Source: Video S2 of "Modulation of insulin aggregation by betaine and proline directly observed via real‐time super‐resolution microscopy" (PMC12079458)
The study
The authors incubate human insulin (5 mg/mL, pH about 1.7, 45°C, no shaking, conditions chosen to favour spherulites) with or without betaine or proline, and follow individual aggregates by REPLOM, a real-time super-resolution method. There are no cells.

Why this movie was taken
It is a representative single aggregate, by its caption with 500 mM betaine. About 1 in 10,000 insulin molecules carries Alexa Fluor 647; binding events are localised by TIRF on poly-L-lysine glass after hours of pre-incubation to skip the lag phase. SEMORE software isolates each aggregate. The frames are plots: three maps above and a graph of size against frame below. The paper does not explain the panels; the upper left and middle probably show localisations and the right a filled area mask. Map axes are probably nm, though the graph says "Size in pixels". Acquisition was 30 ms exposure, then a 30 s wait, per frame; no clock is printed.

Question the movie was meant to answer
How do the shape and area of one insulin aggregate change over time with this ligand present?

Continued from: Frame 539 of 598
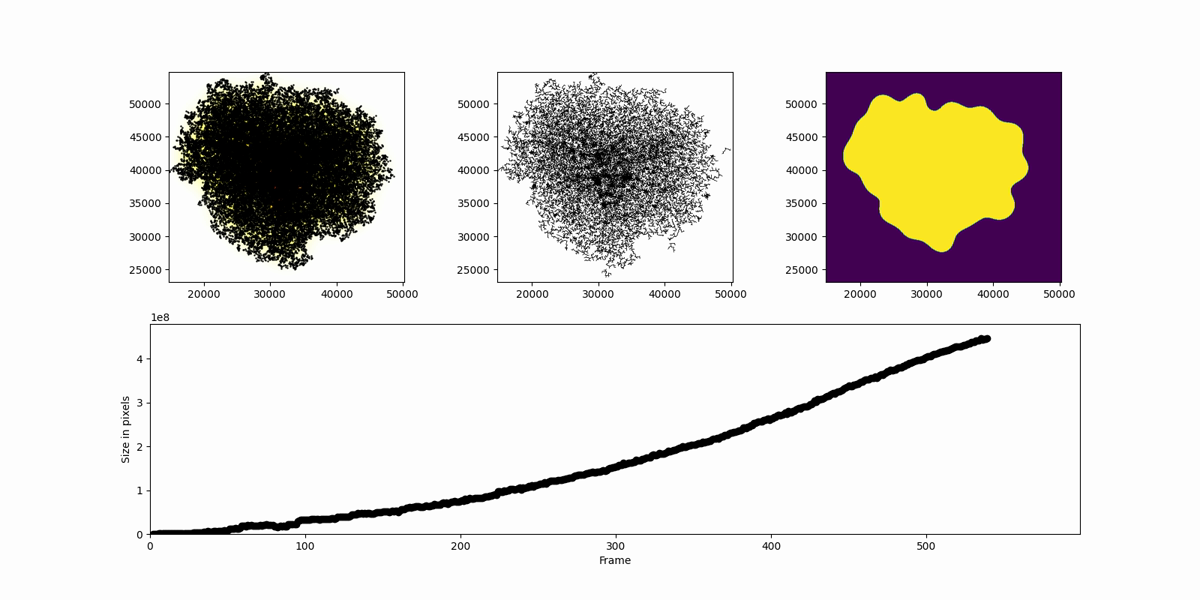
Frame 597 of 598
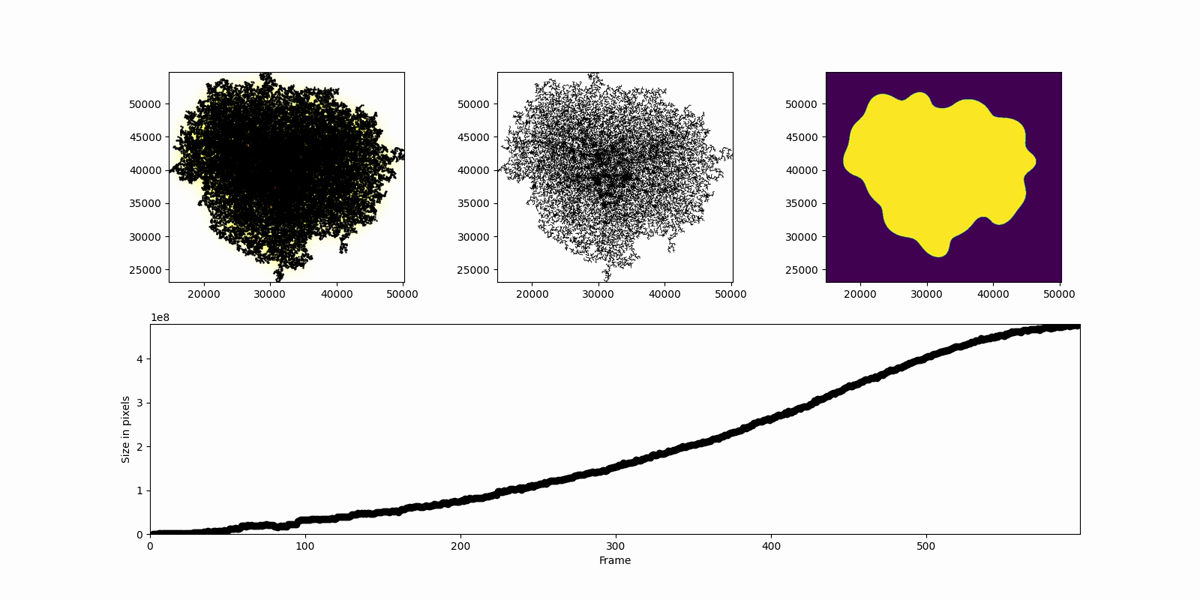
Insulin addition at the edge has nearly stopped enlarging the aggregate. Area rises only from 4.45 to about 4.75 × 10⁸ in 29 minutes, or about 0.4 µm of equivalent radius; the previous rate would have added about 1 µm. Most of that gain comes before about frame 570, and the curve is almost flat by the end.

The clusters beyond the right flank, lower right and lower tip join by about frame 568, and such linking supplies over half of the newly counted localisations. No new outliers replace them, but every localisation left on the map now belongs to the aggregate. The map thus seems to have been limited to this body's own material, and the lack of outliers says little about the front.

The stronger evidence is that binding falls everywhere. The upper and left edges barely move, and still-empty ground from 3 to 12 µm from the centre now gains localisations at only about a quarter to two-fifths of its peak rate. The outer zone fills about a third as fast as an inner zone did earlier at the same coverage. That makes local crowding insufficient and favours a shared cause: less soluble insulin, or less detectable label. In a closed sample, growth is expected to saturate without fresh monomer (PMC9392779).

Over about five hours, a small irregular precursor has become a rounded, still lobed body, about 29 by 25 µm by the mask and up to 35 by 32 µm by its outermost localisations, consistent with a spherulite near the glass. Without a control, neither its shape nor its plateau can be attributed to betaine.

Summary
Acid and heat partly unfold insulin, which can then add to amyloid fibril ends. Branching from existing fibrils builds a spherulite. The movie samples this through rare labelled molecules near the glass. At about 2.5 min the aggregate was a precursor under 2 µm long. By 48 min (frame 95) it was a lopsided, many-armed cluster, largely widened by the analysis linking nearby patches. Insulin then filled the gaps, and by 2 h (frame 243) the body was compact, at about 1.0 × 10⁸ nm² (about 100 µm²). From there to nearly 4 h (frame 465) its whole edge advanced. The mask's equivalent radius gained about 1.6 µm every 37 min, and the footprint of all localisations 2–2.5 µm, as if attachment and branching at the edge set the pace. Expansion slowed after about 4.1 h and almost stopped near 4.75 × 10⁸ by 5 h, while new binding became rarer both inside the body and at its edge. The final mask is about 29 by 25 µm and the localisations span up to 35 by 32 µm: rounded but still lobed, consistent with a spherulite near the glass.

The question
The movie answers this partly. If this is the betaine sample, one aggregate went from a small precursor (frame 5) to a branched patch (95), a compact body (243) and a rounded, lobed one (465–597). Its area rose slowly, then at an increasing rate, then levelled off. The late shape and overall curve are clear. Early steps near frames 58–95 mainly reflect linking, and the mask omits sparse margins. The opening frames label area in nm², which supports the units. The movie cannot show what betaine changed: it has no ligand-free control and TIRF does not show the full three-dimensional shape. The companion recordings warn against generalising. Another aggregate in 500 mM betaine (Video S3) slowed early and reached only about 13 µm² in 517 frames, while one in 100 mM proline (Video S1) reached about 200 µm² in 340 frames.

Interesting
1. Expansion slows on all sides, and binding into still-empty ground falls to roughly a third of its peak at most depths, interior as well as edge. Crowded fibril ends at the front would not explain the interior. Loss of soluble insulin or of detectable label would. High confidence in the slowdown, moderate that the cause is shared, low in which one. Measure soluble insulin, add fresh labelled and unlabelled insulin, and check whether neighbouring aggregates slow together.

2. Satellite clusters appear ahead of the body and later join it. They could be hidden branches or separate seeds. Low confidence: by the end every plotted localisation belongs to this aggregate, so clusters that never joined were probably excluded, and neither their joining nor the missing late outliers can decide. Use denser labelling, 3D imaging and the unsegmented data.

3. Dense core clumps keep their places while sparse binding extends beyond the mask. Dense cores with a low-density outer zone are known in insulin spherulites, and labels there bleach within about one frame, so repeated detection is a less likely cause of the clumps (PMC9392779). Part of the fringe, however, comes from how the mask is drawn. Low to moderate confidence. Add a second-colour insulin late, and compare with electron microscopy.

